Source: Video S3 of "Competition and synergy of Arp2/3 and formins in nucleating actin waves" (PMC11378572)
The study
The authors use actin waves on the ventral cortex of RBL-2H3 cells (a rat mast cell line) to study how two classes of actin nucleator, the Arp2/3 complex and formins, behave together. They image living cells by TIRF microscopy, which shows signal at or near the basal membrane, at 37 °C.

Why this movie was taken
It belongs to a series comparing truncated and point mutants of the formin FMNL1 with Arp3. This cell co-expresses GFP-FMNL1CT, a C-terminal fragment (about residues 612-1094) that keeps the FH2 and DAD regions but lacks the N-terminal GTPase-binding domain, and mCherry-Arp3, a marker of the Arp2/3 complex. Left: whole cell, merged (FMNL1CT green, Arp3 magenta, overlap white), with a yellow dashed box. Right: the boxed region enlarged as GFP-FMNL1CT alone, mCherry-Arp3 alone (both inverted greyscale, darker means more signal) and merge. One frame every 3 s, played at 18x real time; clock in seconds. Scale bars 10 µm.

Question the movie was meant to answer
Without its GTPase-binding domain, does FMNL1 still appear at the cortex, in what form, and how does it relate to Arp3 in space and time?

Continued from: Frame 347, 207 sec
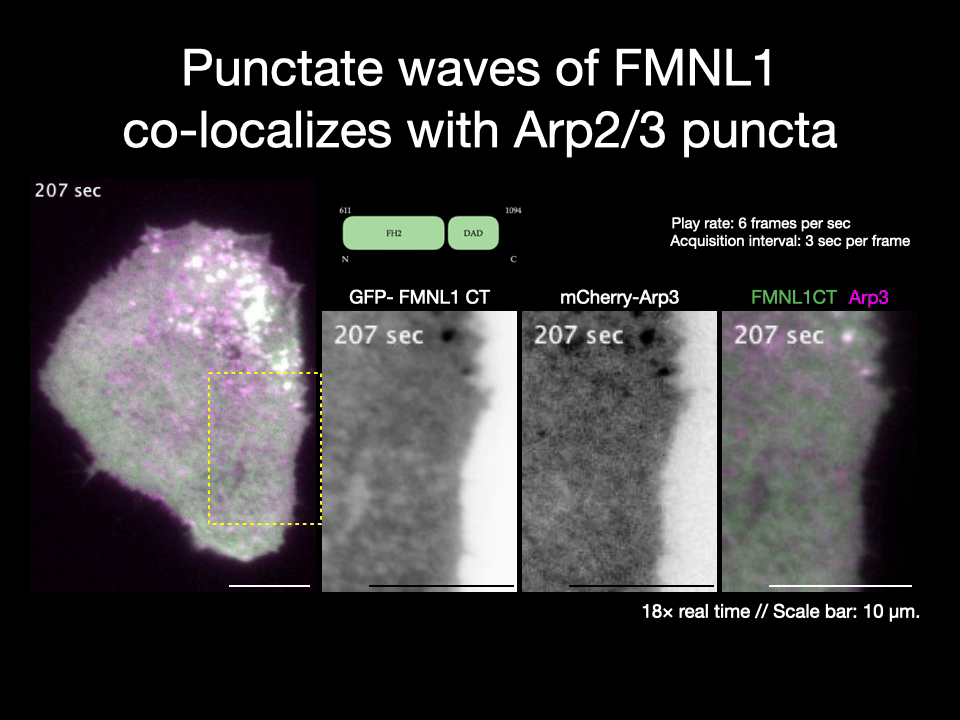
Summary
The ventral cortex of this mast cell behaves as an excitable system. Patches of Arp3 and FMNL1CT puncta switch on, spread to nearby sites and switch off, mostly growing in place rather than sliding. The boxed cortex fired three times: a marginal round at 0–36 s, a second at 39–66 s (dense shared cluster at 42 s), then, after about a minute of rest, a third. Arp3 puncta multiplied from 129 s, FMNL1CT surged by 138 s and formed a dense bar at 162 s, and activity left along the margin by 198–207 s. All three rounds ran away from the lower cell tip, at roughly 0.3–0.5 µm/s, although the first then fell back. Other zones fired meanwhile, including deep cortex at 96 and 183 s. At strong FMNL1CT puncta in the box, Arp3 typically rose about 1 s earlier and fell 1–2 s later, so FMNL1CT sits inside a broader Arp3 episode. Probably Arp2/3 branches supply filament ends that FH2 dimers bind, then formin is released or replaced by capping before debranching. Neither actin nor capping was imaged, so this mechanism is inferred.

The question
Without its GTPase-binding domain, FMNL1 still appears at the cortex, clearly, as transient puncta grouped into travelling or relaying patches (0, 42, 162, 207 s). In space, nearly all strong FMNL1CT puncta in the box carry Arp3, but about half of the Arp3 puncta show little FMNL1CT (for example 123 s). In time, the two are nearly synchronous: whole patches show no lag, Arp3 clearly leads at some sites (39–42, 135–138, 162–168 s), and the typical lead is shorter than the 3 s interval. It shrinks when puncta are chosen by Arp3 and is absent among weaker puncta, so detection and saturation could contribute. Full-length FMNL1 in another cell of this study behaves differently: it sweeps as a diffuse band about one 4 s interval ahead of Arp3, without matching its puncta. A DAD mutant that keeps the N-terminal half (L1062D) is also a broad wave leading Arp3, by about 3 s. The N-terminal half therefore seems to provide the early, diffuse recruitment, leaving FH2-DAD to join Arp2/3 sites. The truncation also removes membrane-binding and dimerization regions (described for FMNL1/2 in PMC4432619), so GTPase binding alone cannot be credited. These are single cells, and endogenous FMNL1 may help bring the fragment in.

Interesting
1. Some Arp3 puncta assemble and disperse without clear FMNL1CT (54–66, 114–123 s). Their filament ends may be capped, or a co-factor may be missing. I am confident of the pattern but not the cause. Test: image capping protein alongside both, deplete it, and try an FH2 mutant that cannot bind actin ends.

2. FMNL1CT often leaves first (45–51, 147–153 s), but the opposite tip is FMNL1CT-rich at 0–51 s and again at 153–162 s, and so, mildly, is the cluster just past the box at 207 s. Filaments there may be less branched. Moderately sure; saturation and display scaling limit the comparison. Test: faster, unsaturated imaging with an actin marker, swapped fluorophores and slowed debranching.

3. The boxed edge moves with the waves: out by about 1.5 µm beside the first front (0–12 s), in by about 0.5 µm as the second round ended (54–66 s), and out by up to 2 µm beside the third (159–177 s). Near the lower tip it advanced with a thin Arp3 rim before FMNL1CT surged inside (123–138 s), so the fragment is not needed to start protrusion there. Waves may support protrusion, though adhesion changes could contribute. Moderate confidence in the timing, low in the cause. Test: cross-correlate edge velocity with both signals, with and without Arp2/3 or formin inhibition.

